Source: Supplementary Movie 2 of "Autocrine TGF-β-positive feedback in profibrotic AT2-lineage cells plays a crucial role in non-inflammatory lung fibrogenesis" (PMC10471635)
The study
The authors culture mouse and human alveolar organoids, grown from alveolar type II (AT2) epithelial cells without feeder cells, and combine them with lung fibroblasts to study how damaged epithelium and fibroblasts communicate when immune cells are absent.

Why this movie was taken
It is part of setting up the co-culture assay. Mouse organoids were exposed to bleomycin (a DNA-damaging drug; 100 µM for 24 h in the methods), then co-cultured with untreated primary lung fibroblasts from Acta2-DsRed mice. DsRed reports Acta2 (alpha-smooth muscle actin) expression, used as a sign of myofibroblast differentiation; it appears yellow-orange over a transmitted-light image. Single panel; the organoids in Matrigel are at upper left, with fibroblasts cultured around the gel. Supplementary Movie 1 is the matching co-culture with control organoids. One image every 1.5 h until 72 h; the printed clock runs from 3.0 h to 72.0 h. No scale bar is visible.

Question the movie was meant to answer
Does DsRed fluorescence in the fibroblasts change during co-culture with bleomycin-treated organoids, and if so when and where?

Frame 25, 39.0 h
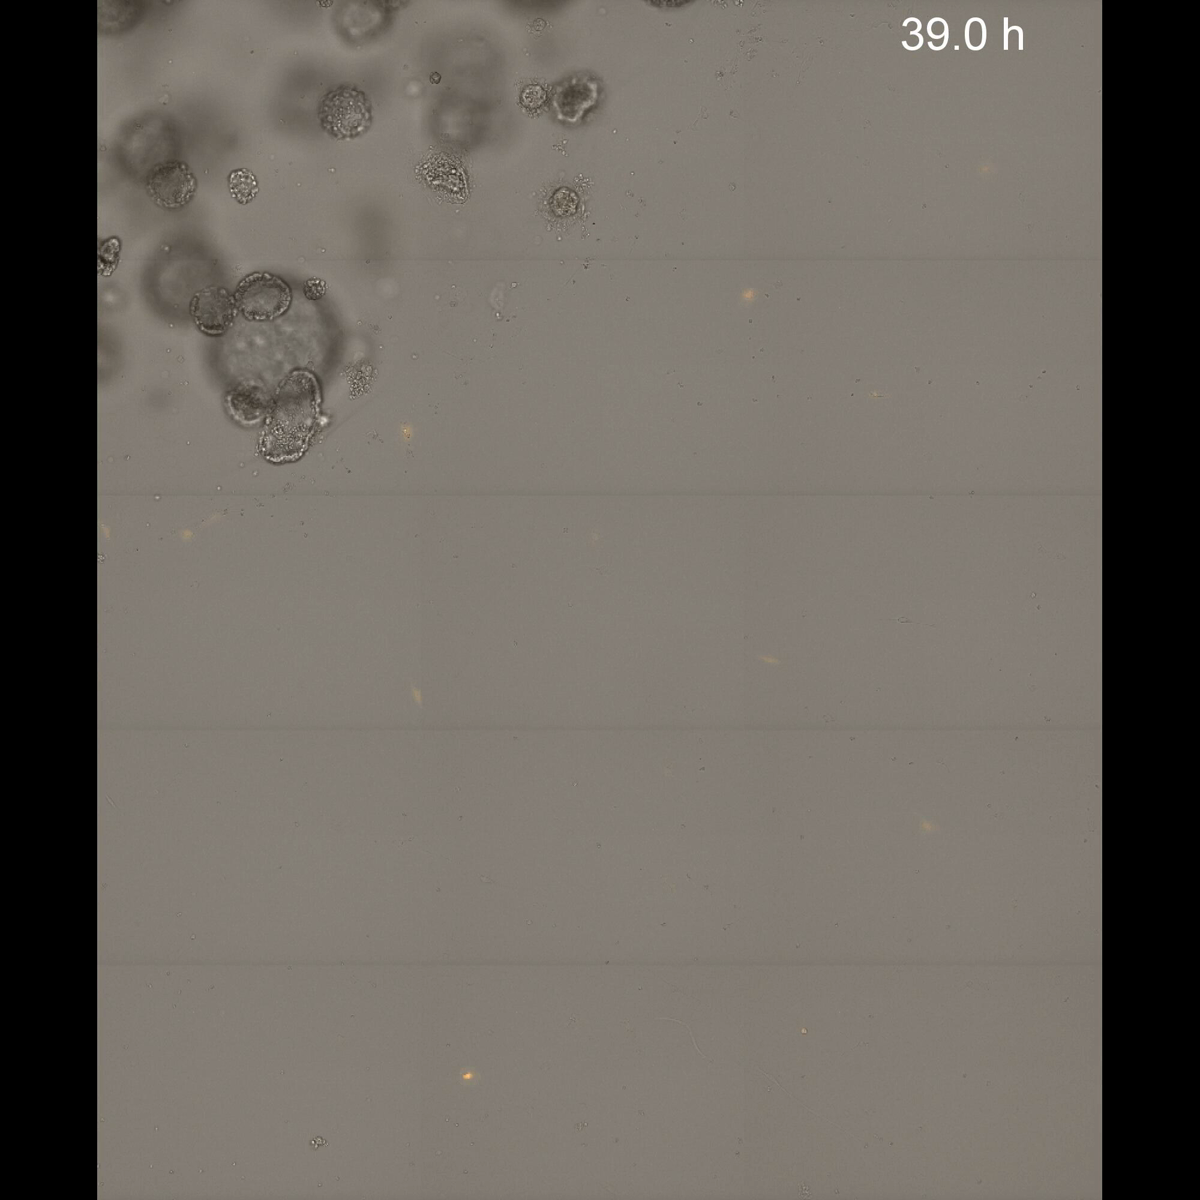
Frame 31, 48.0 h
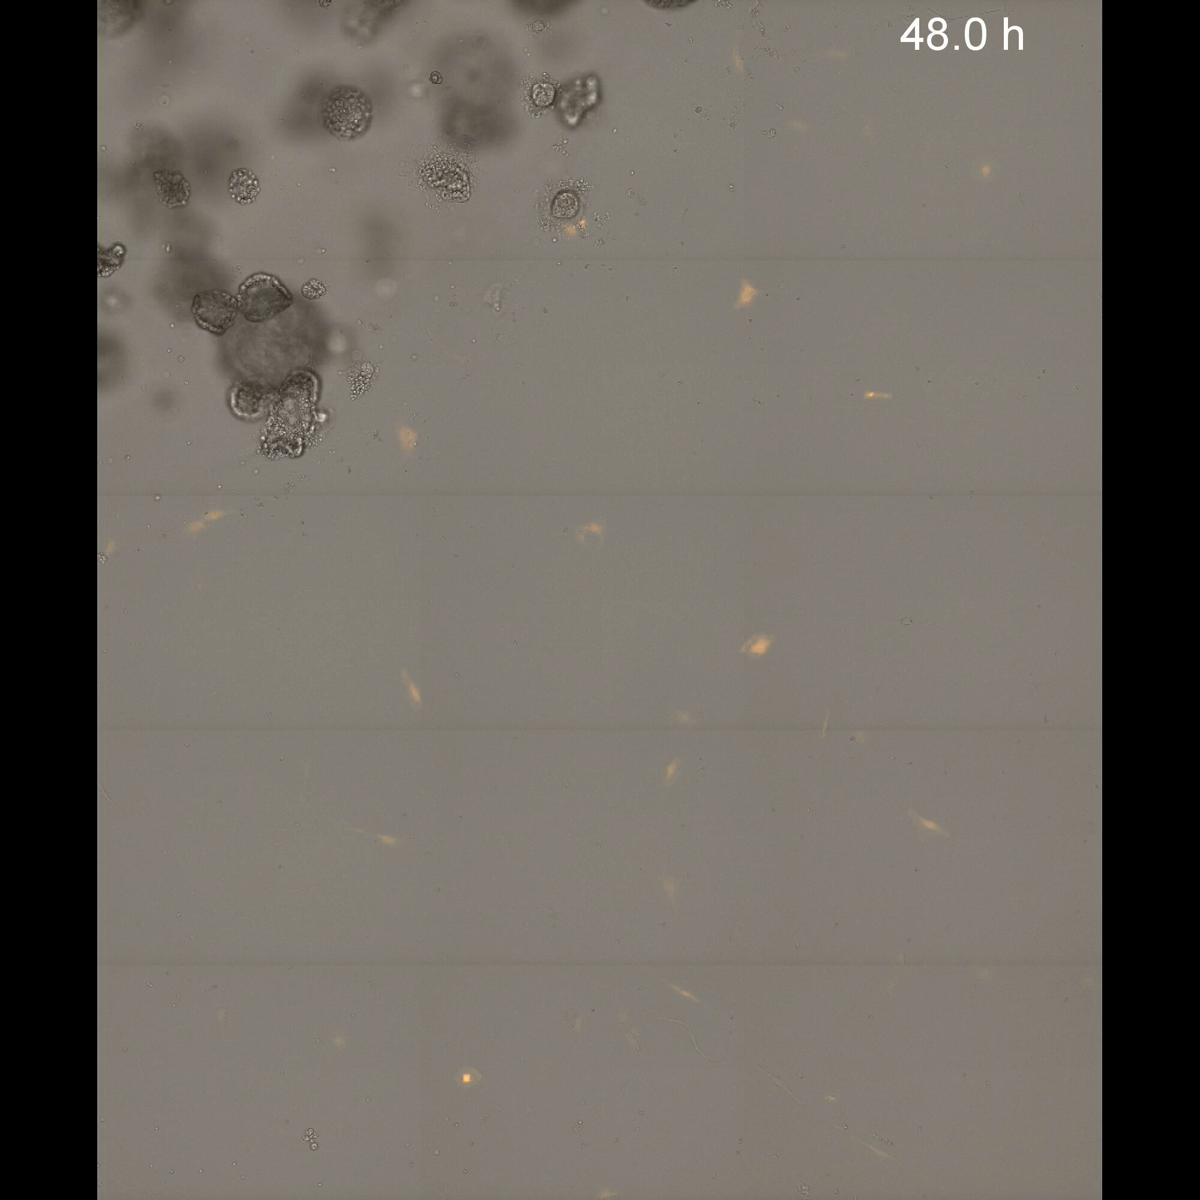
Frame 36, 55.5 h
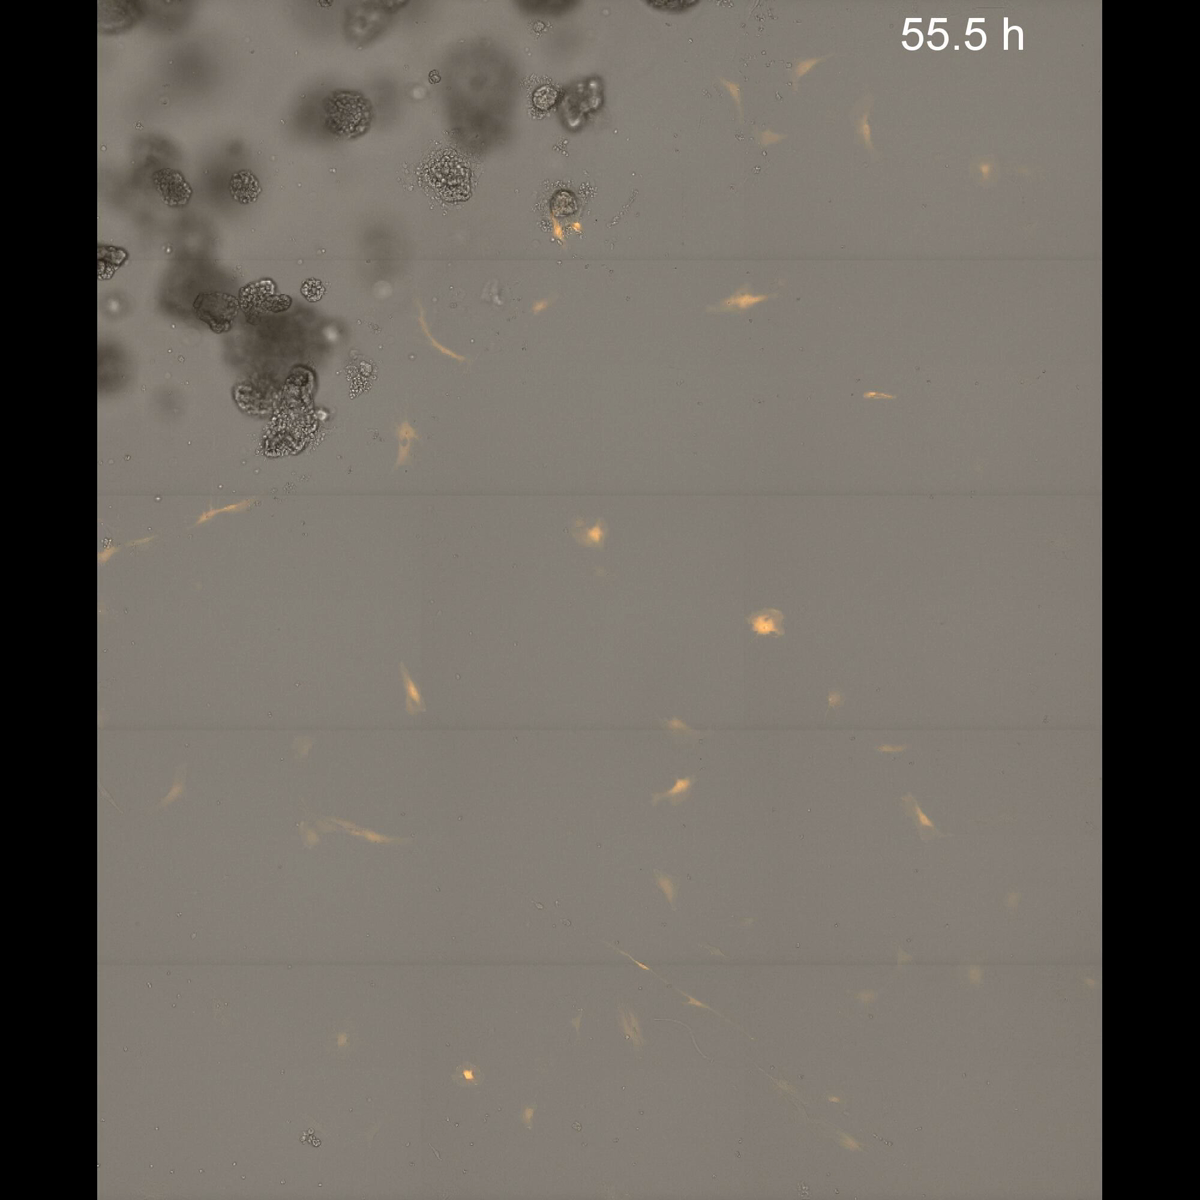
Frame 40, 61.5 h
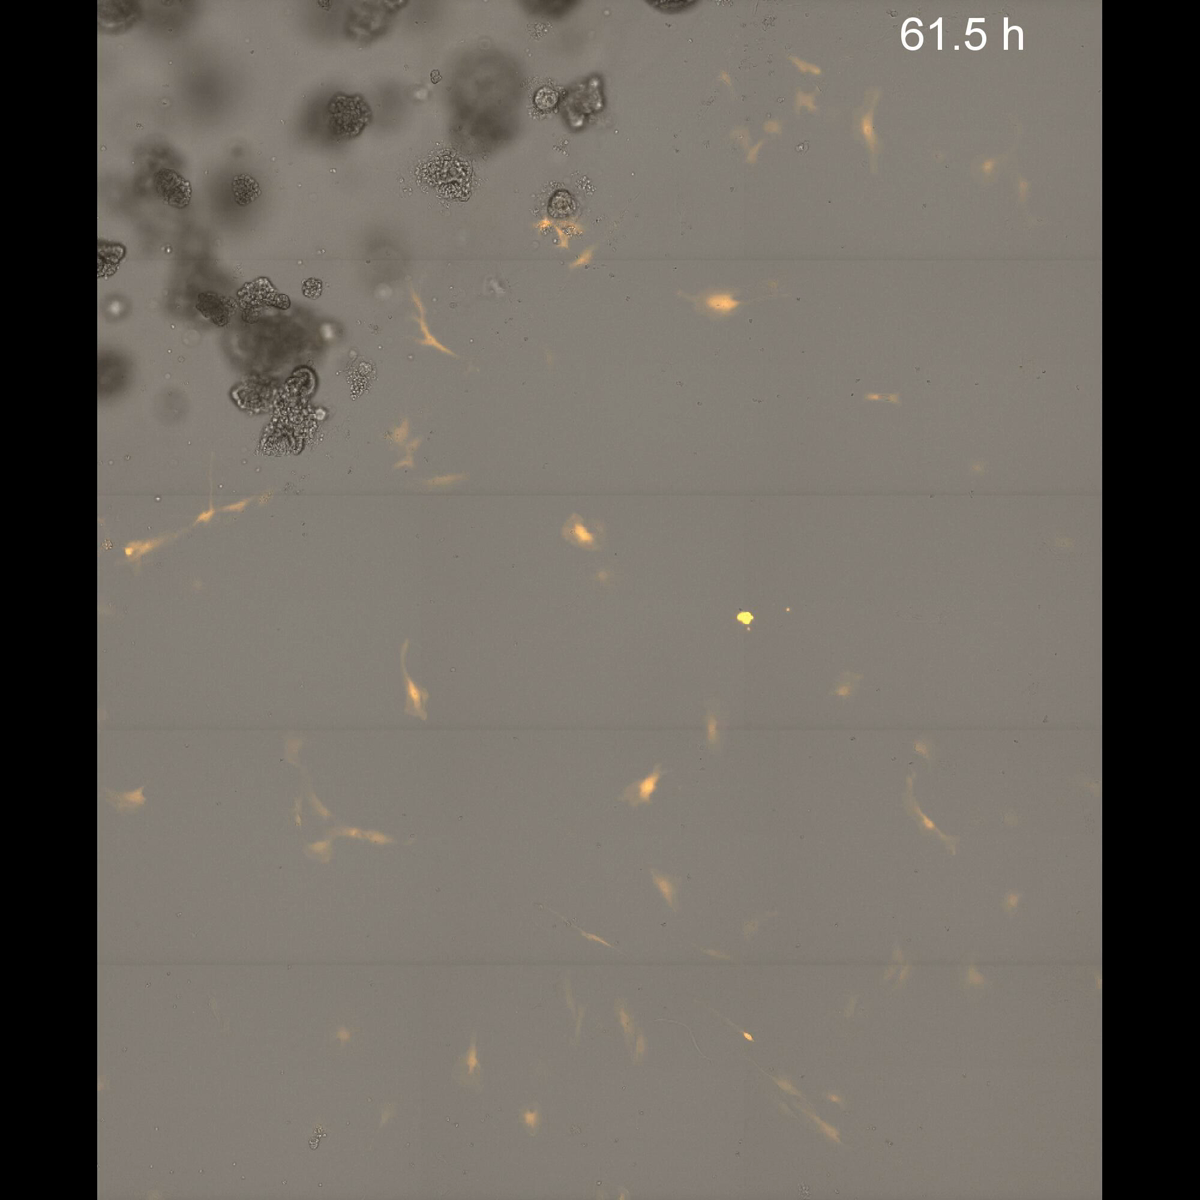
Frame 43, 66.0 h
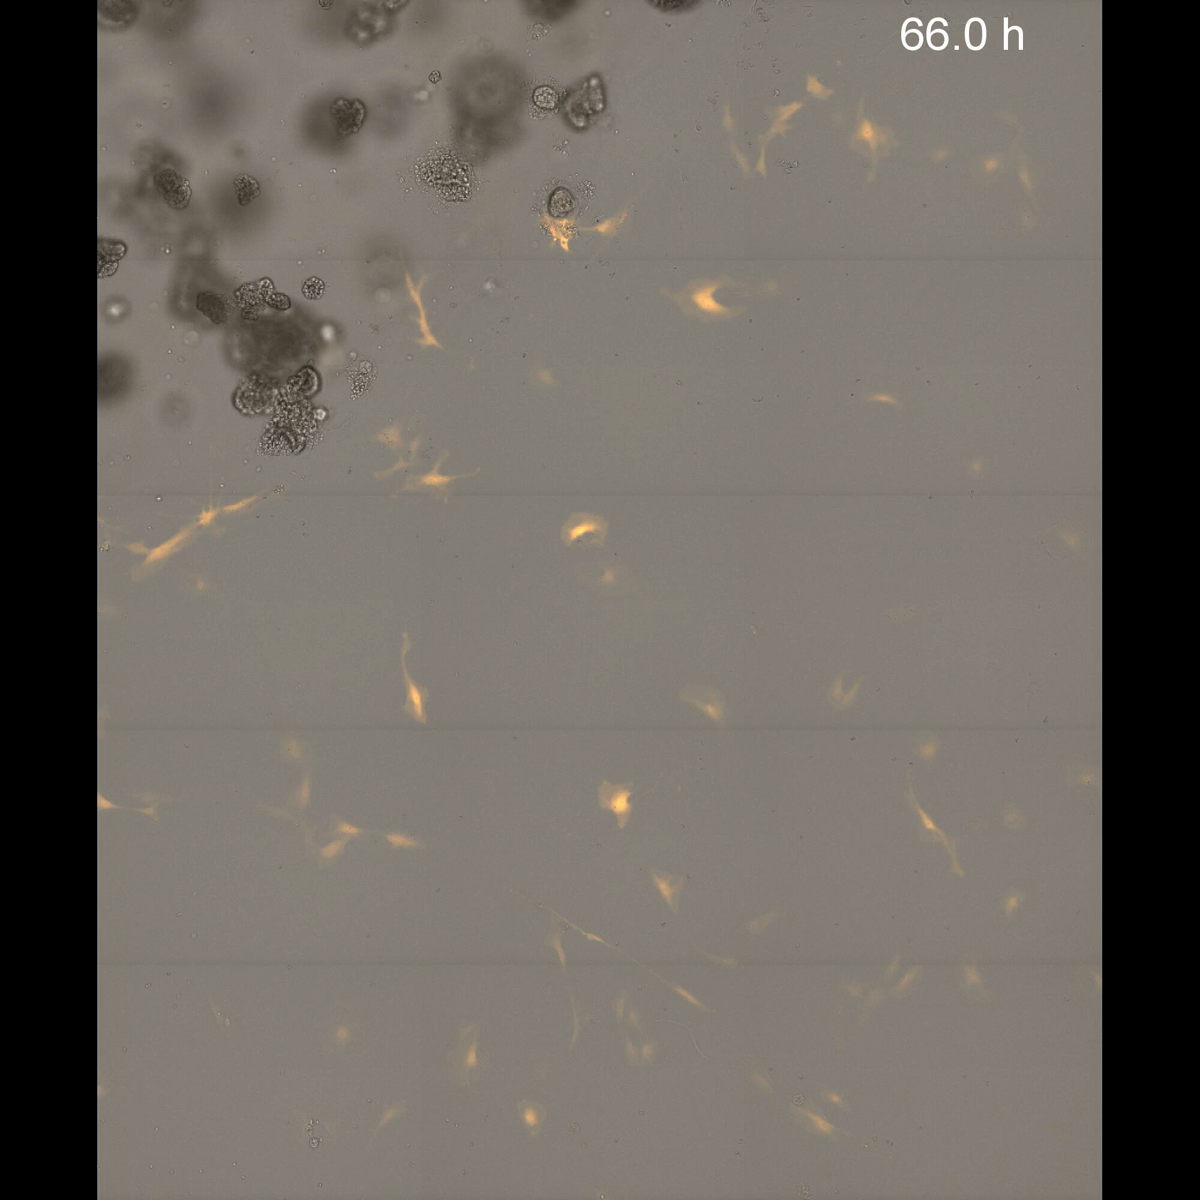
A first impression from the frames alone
A late, clustered epithelial failure coincides with the steepest spread of the Acta2 reporter. Bleomycin exposure ended before co-culture, yet several organoids that survived the first shrinkage fail together at about 42-55.5 h: a deep cyst loses its lumen, another crumples, one of the touching pair caves in, the large cyst becomes opaque, and the elongated organoid loses its clear lobe. DsRed-positive cells rise from about ten to 35-45 over nearly the same period. Failure could release activating factors. Equally, activated fibroblasts could harm the epithelium, or a shared cause such as nutrient depletion, acidification or delayed DNA-damage death could drive both. DsRed maturation places promoter activation hours before visible signal, so much of the response may precede collapse. The largest control cyst folded earlier, so collapse alone is not specific to bleomycin.

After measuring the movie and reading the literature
Late organoid collapse and fibroblast activation probably coincidental
In one movie, six of eleven scored bleomycin-treated lung organoids fail at about 41-54 h while fibroblasts switch on a scar-cell reporter, but the reporter starts at about the same time and reaches a similar number of cells beside untreated organoids, so the overlap is weak evidence of a link; no experiment here tests cause.

The tests that would decide cause (organoids alone, fibroblasts alone, medium sampled before and after collapse, replicate wells) cannot be run on these two movies. What follows describes one bleomycin field and one control field.

The organoid failures are real. Six of eleven scored events fall at about 41-54 h: a deep cyst loses its lumen, another crumples, both members of a touching pair deform, a large cyst turns opaque and an elongated organoid becomes granular. Background brightness is stable. Five of eleven fall elsewhere between 3 and 72 h, and a scan test finds no clustering beyond chance (p=0.18; p=0.58 with the touching group merged), though power is low. Staggered death after DNA damage, with neighbours sometimes going together, is sufficient.

The fibroblast claim is half right. DsRed-positive objects rise from 14 to 39 over 42-55.5 h, but from 13 to 32 beside control organoids, with onset within one frame. This is not the steepest phase: counts rise equally fast afterwards, area gain is largest after 55.5 h, and relative growth is highest before 42 h. Thus the group collapse is not needed for the reporter to turn on or spread in this assay. The paper also shows some positive cells around an empty gel (Fig. 2d).

Several measurements lean the other way. Counts rise faster with bleomycin in the window, 2.20 against 1.47 per hour, with bootstrap limits including zero. The bleomycin/control signal ratio goes from 1.3 at 43.5 h to 2.2 at 58.5 h and then stays flat, with limits of 0.84-3.77 for that change. Nearest the gel the ratio starts at 0.97 at 43.5 h and reaches 2.52 at 72 h, but positive counts there are alike (11 and 12), and the middle zone already had an excess at 42 h. So a collapse-linked boost in brightness is possible, not shown.

The likelier source of the excess is secretion by injured epithelium (inference). Fibroblast-free supernatant raises Acta2 through ALK5, TGF-beta-treated organoids without bleomycin raise DsRed, and TGF-beta genes are up by culture day 9. That supernatant was conditioned for 72 h, so dying organoids may have contributed. DsRed maturation (established knowledge) places promoter activation hours earlier.

The source paper reports the endpoint DsRed difference and about 20% against 8% apoptotic cells at day 8, but I found no time course. PMC8693665 shows related epithelium-dependent contraction. What remains new is a timing description in one field, probably ordinary.

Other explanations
Collapse adds a pulse of activating factors, or removes an epithelial brake, about 15%. For: 6 of 11 failures fall where the signal ratio rises 1.3 to 2.2, and the innermost ratio rises only from 43.5 h (0.97 to 2.52), as a delayed local response would. Against: middle-zone ratio is already 2.5 at 42 h (few cells); near-gel positive counts are not higher in bleomycin (7 vs 11 at 55.5 h, 11 vs 12 at 72 h), so the excess there is brightness and area, not recruitment; bootstrap includes no change; DsRed maturation lag.
Shared cause such as medium depletion or acidification, about 12%. For: control organoids also darken. Against: control shows no group collapse in the window. Needs medium refresh; untested.
Activated fibroblasts harm the epithelium, about 4%. Against: at 40.5-42 h only 4-5 positive objects lie within 600 px of the gel corner in bleomycin and 3-4 in control, yet only bleomycin shows the group collapse. DsRed-negative fibroblasts are not counted, so this is not excluded.
Focus or illumination artefact, about 4%. Against: stable background, in-plane neighbours stay sharp.
Add-on to any of these: local coupling of neighbouring organoids; four of the six late failures appear touching or overlapping by eye. Projection overlap does not prove contact.

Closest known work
Nearest is the source, PMC10471635 (opened, passages and figures): same co-culture; reports higher endpoint DsRed and more apoptosis with bleomycin. Left as new: only the timing description in one field, 6 of 11 organoid failures at about 41-54 h and the parallel DsRed curves in bleomycin and control.
PMC8693665 (opened, passages only): human stem-cell alveolar organoids containing fibroblasts; bleomycin causes epithelium-dependent matrix contraction, and ALK5 or alphaVbeta6 inhibition helps. Differs: mixed human matrix measured on days 11, 14, 17; no single-organoid collapse timing in what I read.
PMC4527711 (not opened, abstract): normal epithelial cells inhibit myofibroblast differentiation through prostaglandin E2; a lead for the lost-brake reading, untested here.
No paper timing organoid collapse against Acta2 activation surfaced in six searches; that is a limited search of titles and abstracts.

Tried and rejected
Texture-change event timing missed the visible pair collapse and is not used. Mean-darkness traces catch the pair collapse and the small late failures but not the deep cyst or elongated organoid, so those times are by eye. Lamp change rejected from stable background. A few bright cells driving the ratio: top 5 objects hold 43-72% of bleomycin signal, but dropping up to 8 brightest tiles keeps the 43.5-58.5 h rise. Corrected from the first version: 'excess near the gel' holds at 72 h, but its timing differs by zone and near-gel counts show no excess; the brief pause in slowing growth occurs in control too. Clustering test has 8-11 hand-scored events and cannot exclude real clustering.

